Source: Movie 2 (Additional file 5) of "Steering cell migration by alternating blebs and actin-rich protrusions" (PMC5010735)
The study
The authors transplant single mesendoderm progenitor cells into host zebrafish embryos, film them migrating in vivo during gastrulation, and study how direction of movement is controlled.

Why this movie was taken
It is a high-resolution example of a control cell (donor injected with cyc mRNA to induce mesendoderm fate). Hosts for these experiments were MZoep mutants, which lack their own mesendoderm progenitors; the caption does not name the host. Green is Lifeact-GFP (filamentous actin). Red is GPI-RFP (plasma membrane) in the caption, but the text describes Dextran-Alexa 594 (cytoplasm) for such movies, so the red marker is unsure. Single panel, two-photon, filmed between 6 and 8 hpf, one frame every 10-25 s; printed clock (min:sec) 00:00 to 30:25. Scale bar 10 µm. The white line is probably the track of the cell's centre of mass, as in a related figure; it is already complete in the first frame. RUN and TUMBLE are the authors' labels, defined from the track: straighter movement versus a lasting turn above 45 degrees.

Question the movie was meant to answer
How do the cell's movement, shape and protrusions compare between periods labelled RUN and TUMBLE?

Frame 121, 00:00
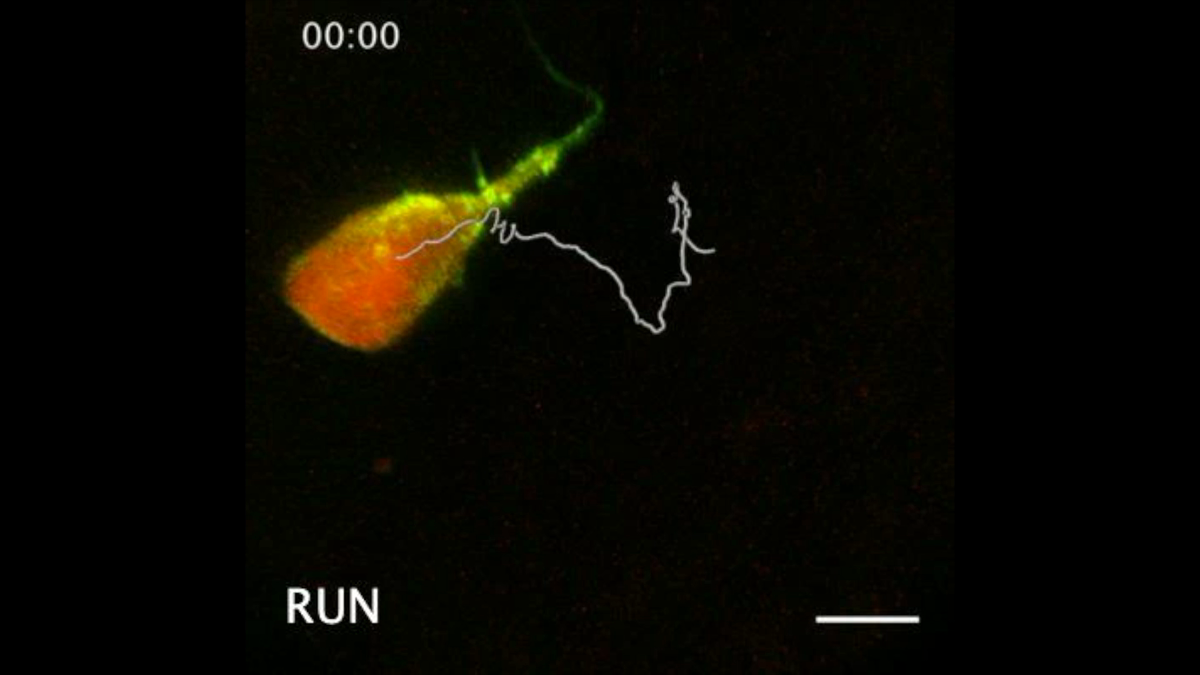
The system is a single mesendoderm progenitor migrating through a living zebrafish gastrula, between unlabelled host cells and matrix. If the host is MZoep, it has no mesendoderm progenitors of its own, so the donor must steer without like neighbours. In such cells, actin polymerisation pushes out filopodia and sheet-like or finger-like protrusions, while actomyosin contraction can drive blebs and pull the body forward once a protrusion has gripped. The experiment asks whether the balance and placement of these protrusions differ between straight runs and turning tumbles. Lifeact-GFP reports where filamentous actin gathers; the second marker fills the body interior, which fits cytoplasmic dextran better than a membrane label, though projection through the cell could mislead.

At the start, in a period labelled RUN, the cell is strongly polarised. Its rounded body, nearly 20 µm long, tapers into one dominant protrusion, where actin is concentrated in bright clusters along the stalk. The stalk narrows into a long, bent, thread-like extension, and one short filopodium leaves its base. The opposite end is smooth and actin-poor. The track's first stretch leads roughly toward this protrusion, so it is probably the leading edge, but a single frame cannot exclude a trailing retraction fibre at its tip.

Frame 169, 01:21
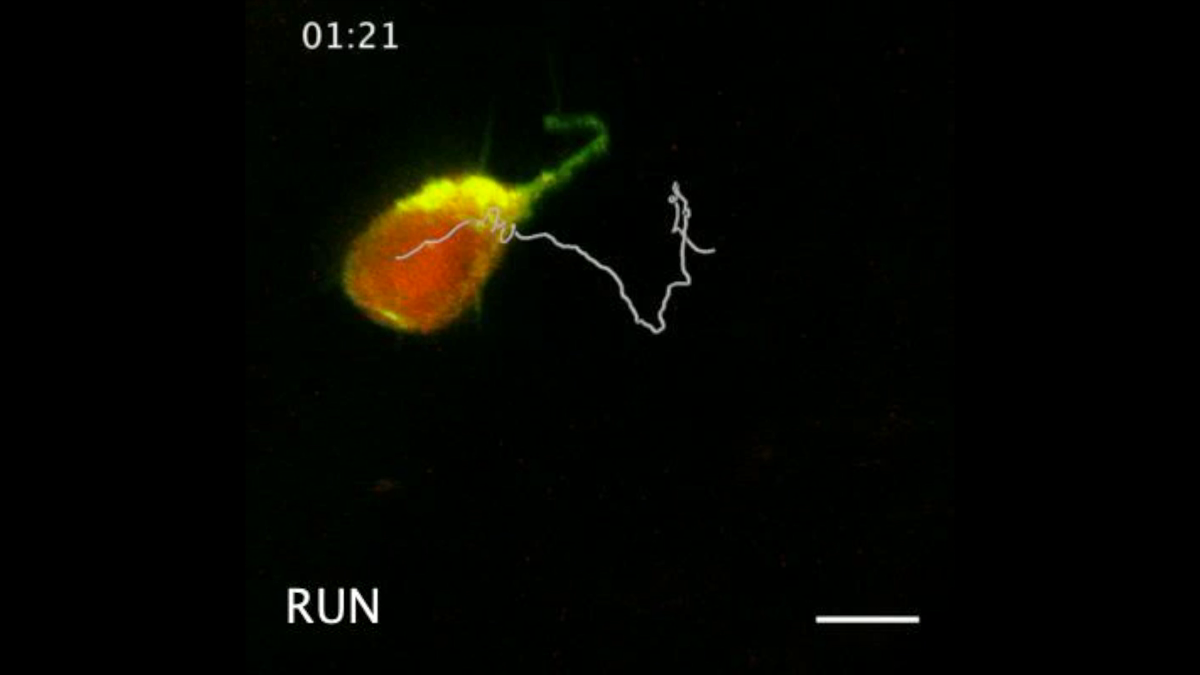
The cell is running by drawing its body up to its dominant protrusion, so this is the leading side and the trailing-fibre reading of the stalk is now unlikely. The rear advances steadily by about 5-6 µm in 81 s, roughly 4 µm/min, more than the front of the body, so the cell shortens and rounds. The bend in the thread slips about 3 µm sideways but hardly moves along the run axis, which fits a partly anchored protrusion with traction in front and probably actomyosin contraction behind.

The actin is reorganised as well: the clusters fade from the thinning, shortening stalk, while filamentous actin builds from about 00:40 into a broad cap at its base. The cap could come from retrograde flow, new polymerisation or cortical contraction; Lifeact cannot separate these. By 01:21 the distal thread has kinked and shortened into a blunt hook, probably retracting after losing tension. The short filopodium persists, and a fine process appears on the opposite flank, yet polarity holds.

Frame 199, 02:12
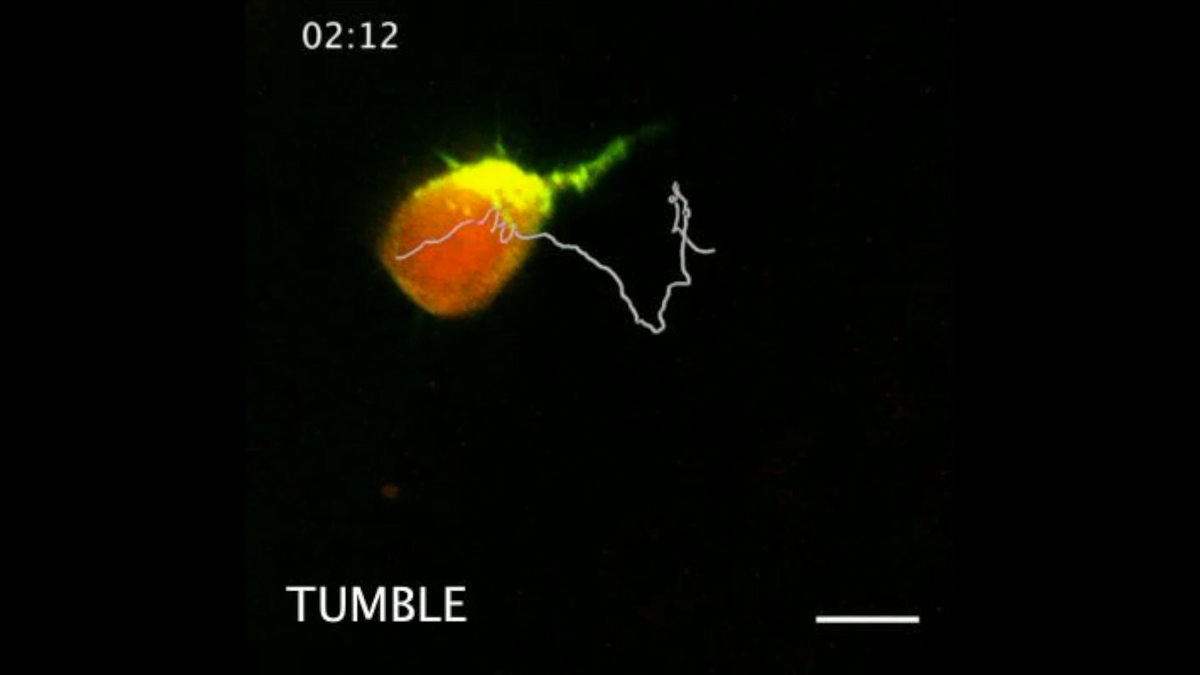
The cell is still running on the same axis as it enters the period labelled TUMBLE, so no turn is visible yet. Its rear advances about 4 µm in 51 s, a pace close to before, while the front of the body gains less and the cell rounds further. A streak of filamentous actin brightens at the rear cortex until about 01:42, then fades, perhaps marking local contraction behind the body.

What changes first is the front. The actin cap thickens and spreads across the leading side, and by 02:12 a second filopodium stands beside the older one, away from the main stalk. These could become competing sites of protrusion, but neither redirects the body so far.

The main protrusion is not lost, as its hooking had suggested: the hook folds into the stalk, which gathers actin clusters, and its fine distal thread swings outward, straightening the whole extension by 02:02. Renewed tension or fresh polymerisation could explain this.

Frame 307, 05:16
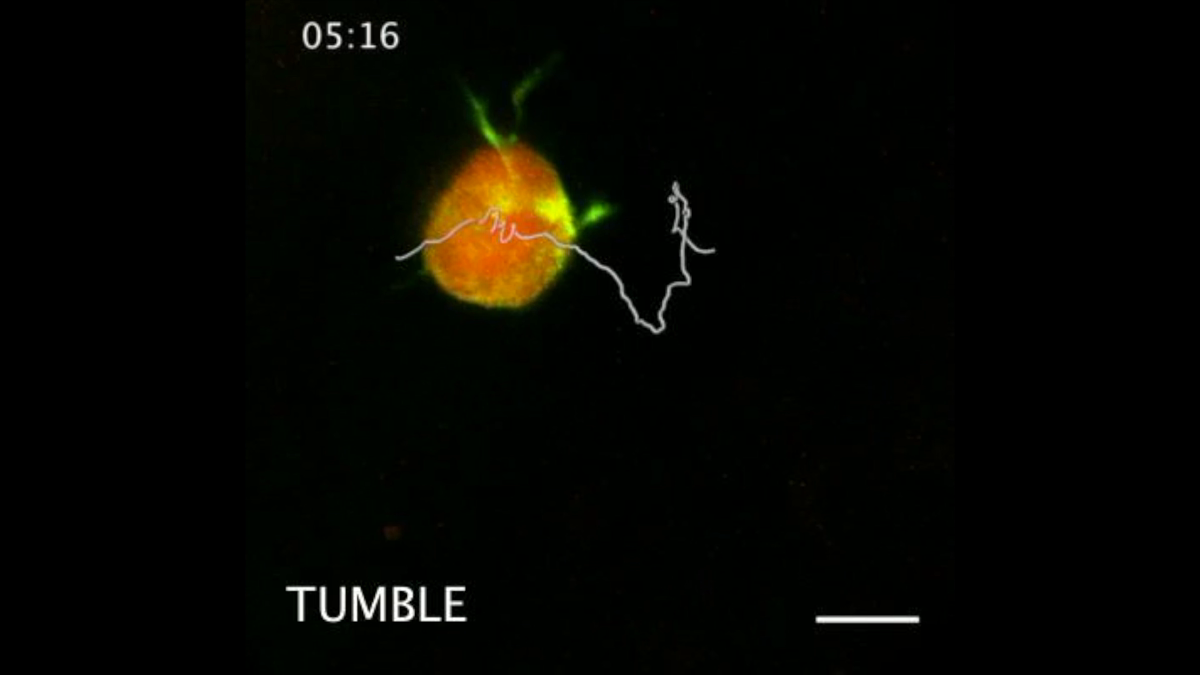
The cell is tumbling by replacing one dominant protrusion with two competing ones, while net movement falls to about 1.2 µm/min and the body starts to rock across its old axis. The rear advances about 3 µm by 03:44, then barely moves.

The paired filopodia thicken by 02:43 and converge into an actin-rich spike, which lengthens and later forks, well off the old axis. Meanwhile the original stalk thins, curls and shrinks to a short actin-rich stub, so its renewed straightening was temporary. The two sites may be competing for actin or polarity regulators, or the stalk may simply have lost its grip.

From about 03:30 blebbing and cortical actin alternate between the spike side and the opposite cortex. By 03:44 a rounded, actin-poor bulge filled with cytoplasm swells behind the spike, beyond a band of filamentous actin, probably a bleb leaving the old cortex behind, just as an actin arc peaks opposite. Within about 30 s actin lines the bulge as it draws in; a cap is bright there by 04:24 while the opposite arc fades. By 05:05 a second bleb swells on the spike side as the far rim brightens again. In other cells blebs also expand for 10-30 s before a cortex re-forms inside them (PMC4632591). The cell's centre swings about 3 µm toward the first bleb and back, without committing to a new direction. Contraction on one side probably squeezes cytoplasm into the other, though Lifeact does not report myosin.

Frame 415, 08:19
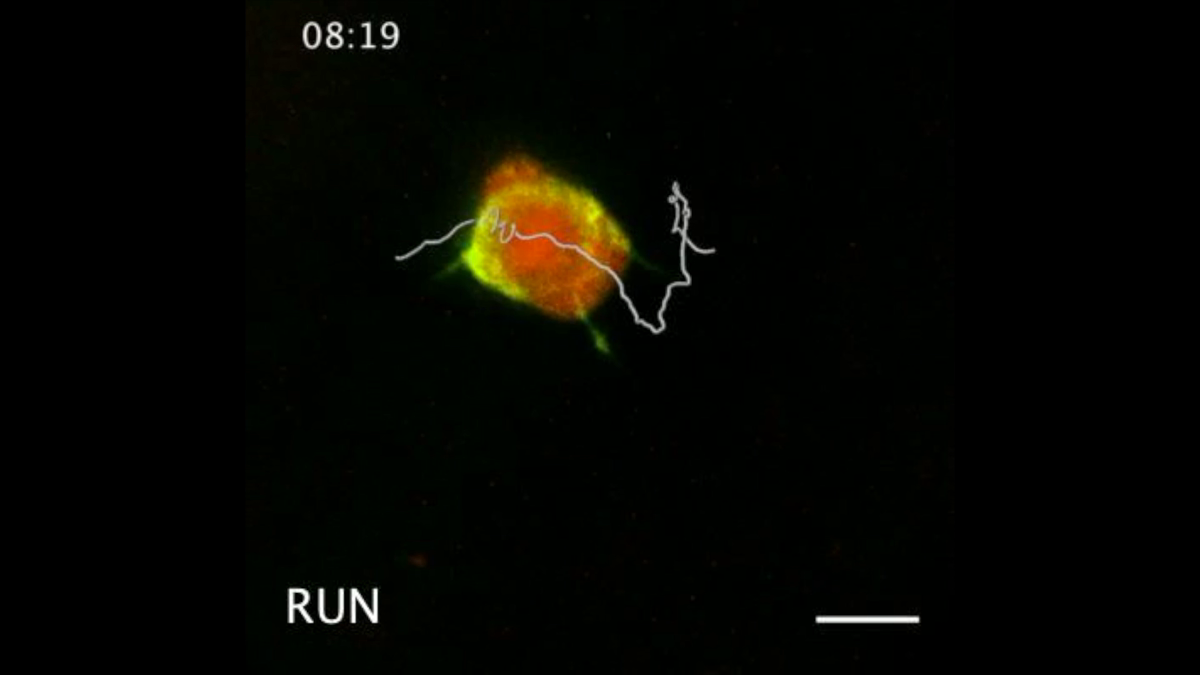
The cell is resolving its tumble by abandoning the forked spike and pushing forward again from the side of the old stalk. The spike thins from 06:17 and is gone by 08:19, while actin stays concentrated at the stub's base, which sharpens into a small pointed protrusion by 07:18. A new filopodium 5-6 µm long stands beside it by 07:49 on the flank facing the coming path, perhaps helping to set direction.

Until then the body keeps rocking. Actin-poor, bleb-like bulges swell at the rear flank (06:07), the rear shoulder (06:47), the rear flank again (07:38-07:49) and the old spike side (08:09-08:19), each facing cortex where filamentous actin is near a peak. Actin on the spike side peaks at about 06:17 and 07:49, and on the opposite side at about 06:47 and 08:19, so the alternation begun earlier continues with a period near 95 s. It fits a cortex that contracts on one side, pushes out a bleb on the other and then rebuilds and contracts there, though myosin is not labelled. The cell's centre swings about 2 µm across its path with each cycle, so blebbing adds zigzags to the track more than it steers.

The body creeps forward until 07:49, then its rear advances about 3 µm in 30 s as RUN begins, partly because the rear bleb draws in. The bright rear actin probably marks contraction there.

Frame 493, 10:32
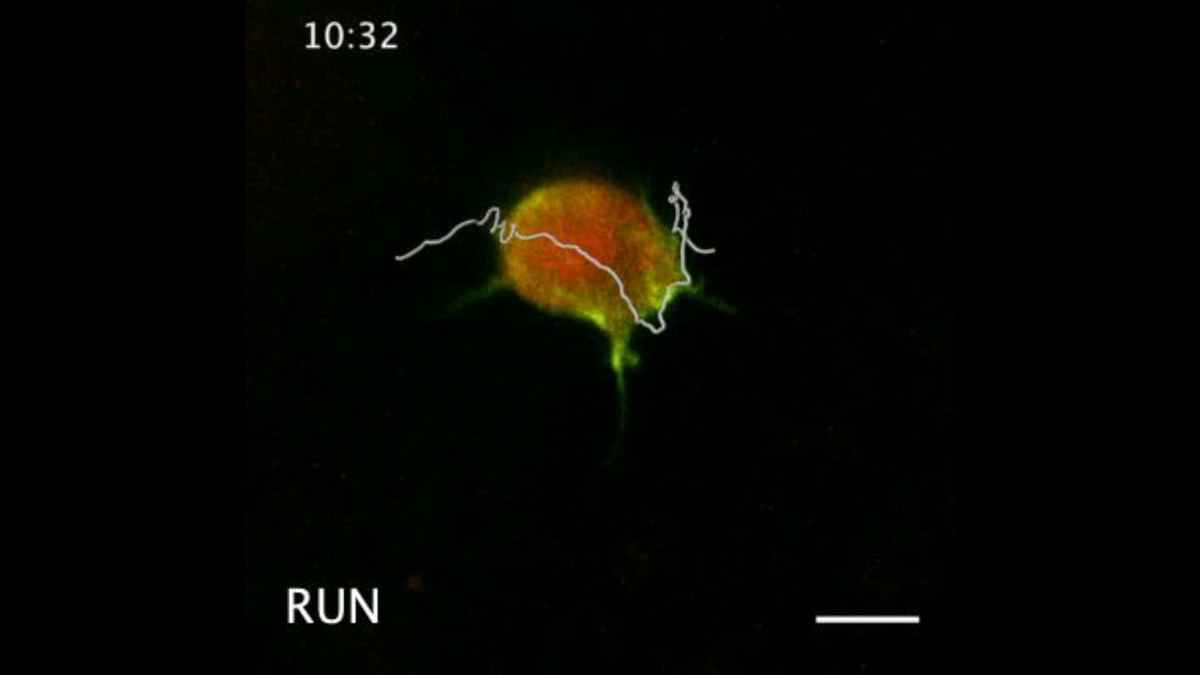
The cell is now running by a stretch-and-follow cycle at the front, instead of blebbing. Between 08:40 and 09:20 the forward corner grows from a fine process into a broad, cytoplasm-filled wedge about 4-5 µm long while the rear moves little. Actin lines the wedge and its ragged tip, so polymerisation probably drives it, unlike the actin-poor bulges of the tumble. From 09:41 the rear creeps up, the wedge merges into the body and the cell rounds again. Net progress is about 5 µm in 133 s (2.2 µm/min), about half the pace of the first run.

The earlier filopodium gathers actin at its base by 09:00 and grows to about 13 µm, with a thickened, briefly branched base at 10:32. With the wedge site it brackets the coming path, so direction may reflect their combined pull.

The last bleb-like bulge broadens by 08:40 into an actin-poor rear lobe that stretches the cell, and this lobe rounds off only as the rear moves up after 09:30. No clear new bleb follows, while bright rear actin fades. A thin rear process lengthens backward before following the body, suggesting a filopodium more than a passive retraction fibre.

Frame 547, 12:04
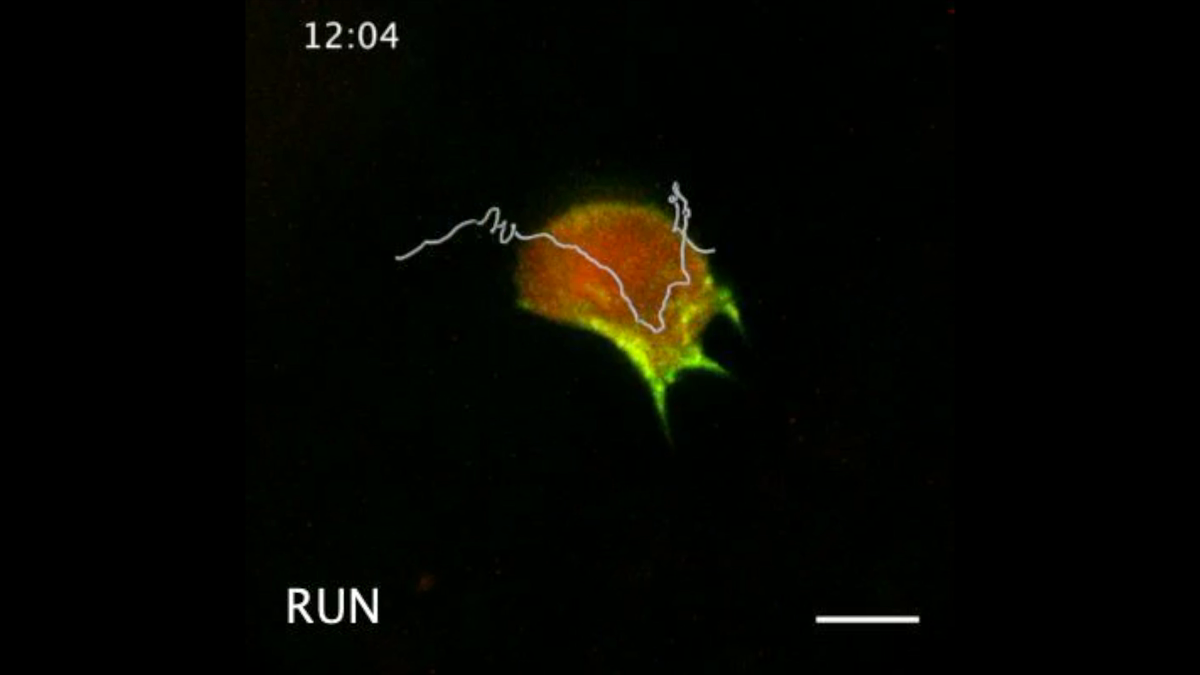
The running cell is turning its long filopodium into a broad, actin-driven front. Between 10:42 and 11:03 the thin distal shaft is lost while its actin-rich base splits into diverging spikes. By 11:33 the base is a fan of four or five spikes, then cytoplasm fills in behind them and by 12:04 two main spikes remain, now pointing more along the coming path. Filopodia probably seed a sheet-like protrusion here, as branched actin polymerises between their bundles, though Lifeact does not distinguish network types.

On the other side of the path, the wedge-side process thickens and curves forward. The front widens between these two sites, which supports the idea of shared traction. Actin also builds along the smooth, concave flank beside the fan, probably a contractile cable under tension between adhesions.

The rear advances only about 2-3 µm in 92 s, mostly after 11:13, so protrusion again leads and the body follows. The rear process shortens away, and no clear bleb appears.

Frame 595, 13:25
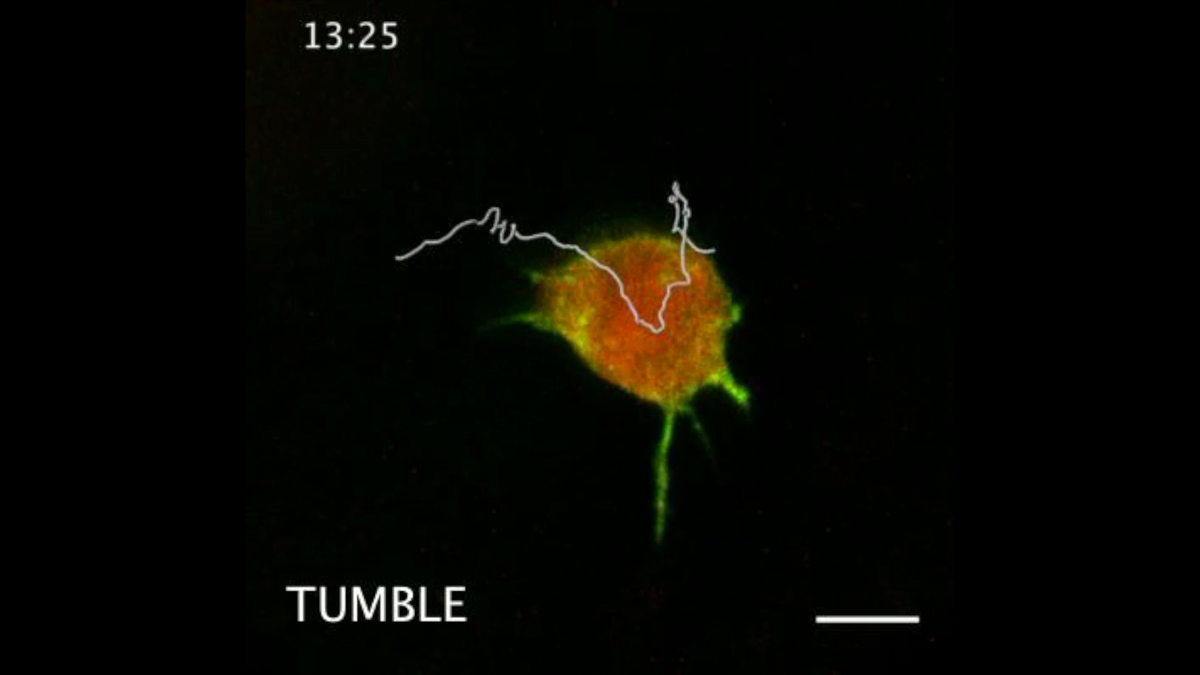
The cell is ending its run by pulling its body into the space opened by the fan, then losing its broad actin-rich front as TUMBLE begins. The rear follows by about 4 µm in 81 s, and cytoplasm fills the concave flank. The flank's actin band fades as it straightens, which fits a tension cable relaxing, though disassembly alone could explain it.

The fan did not mature into a lasting sheet, as the last note implied. By 12:45 its main spike is a thin filopodium beside a fainter companion, and its tip keeps advancing, reaching about 13 µm by 13:25. The neighbouring spike becomes a blunt, actin-rich stub, while the wedge-side process shrinks to a knob.

On the rear flank, a filopodium appears by 12:24 and lengthens beyond where the body had been, so it is actively extending and not just a retraction fibre. A shorter one joins it. Protrusions are now spread around the cell, probably weakening polarity, but no turn or clear bleb is visible yet.

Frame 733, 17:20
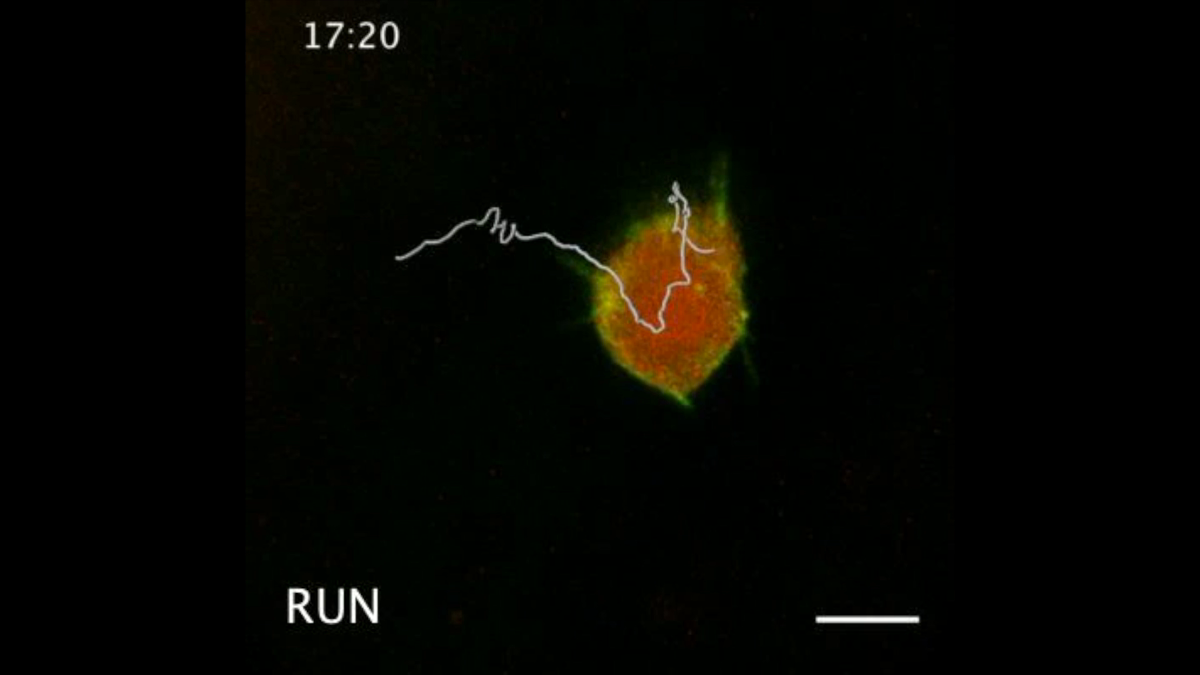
The cell is using this tumble to build a new actin-rich front opposite its longest filopodium, turning sharply back from its earlier course. Filamentous actin gathers on the former rear side by 14:37, shifts to the adjacent shoulder by 15:18 and peaks there at 15:58 as a dense cap with a short spike. By 16:39 the cap splits into spikes, RUN begins at 16:49, and by 17:20 cytoplasm has filled in behind a taller process. This sequence fits protrusive polymerisation better than a purely contractile cap. Only a small actin-poor bulge appears on one flank, near 14:20, so this turn does not depend on large blebs.

The old front meanwhile fails. Its filopodium branches by 13:56 and reaches about 20 µm, and the body tapers and creeps about 3 µm toward it until 15:18, suggesting traction. That side of the body then draws back about 5 µm while the filopodium collapses to a small spike between 15:58 and 17:20, probably through lost adhesion plus rear contraction. The wedge-side stub curls and disappears. A long, pulling filopodium therefore did not set direction here, which weakens the earlier steering idea.

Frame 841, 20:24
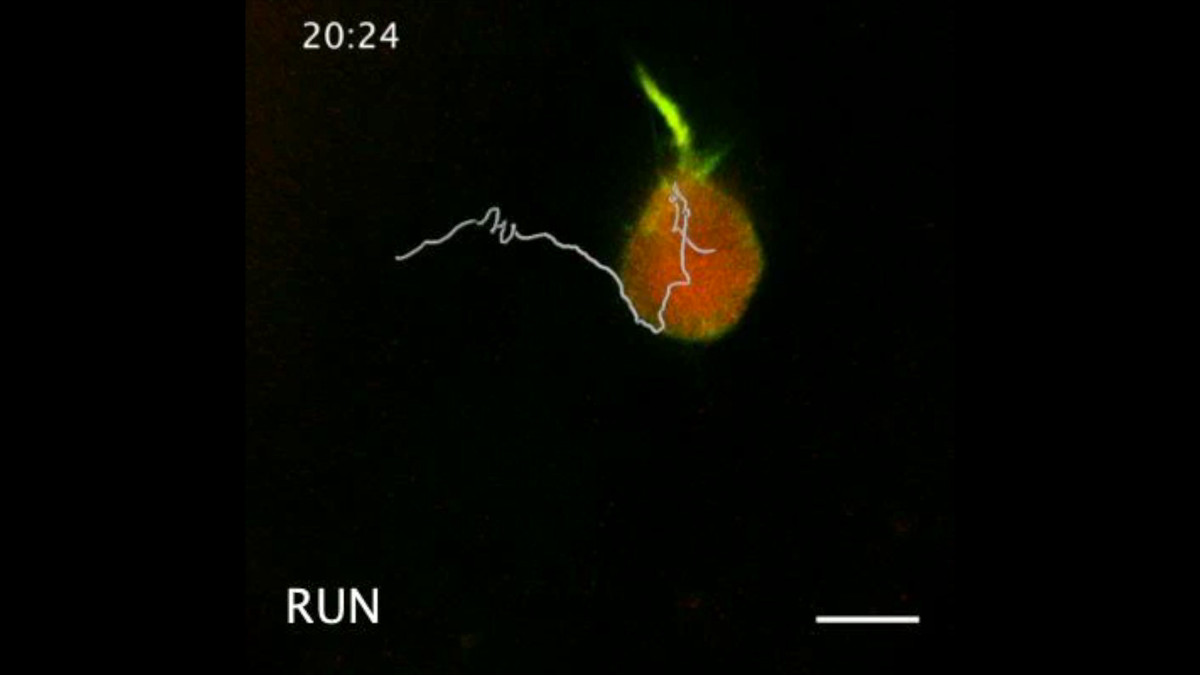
The cell is running back along its new course by concentrating protrusion at one site and drawing its body up to it. The tall process grows from the new front at about 4 µm/min until 19:53, while the body tapers toward its base. The rear follows in steps, about 5-6 µm in 184 s, with more than half of this after 19:22, so protrusion again leads. Filamentous actin brightens on both front shoulders at 17:51 and briefly at the rear at 18:52, probably marking local cortical contraction.

As side and rear filopodia disappear, actin builds at the process base by 19:22, spreads through a looped shaft and forms a thick, intense bundle by 20:24. New polymerisation or bundling could produce this, though compaction may contribute as the tip draws back slightly. This time the body follows a long process that recruits actin, suggesting that actin reinforcement and grip matter more than length. The body rounds again, small spikes appear at the process base, and no clear bleb forms.

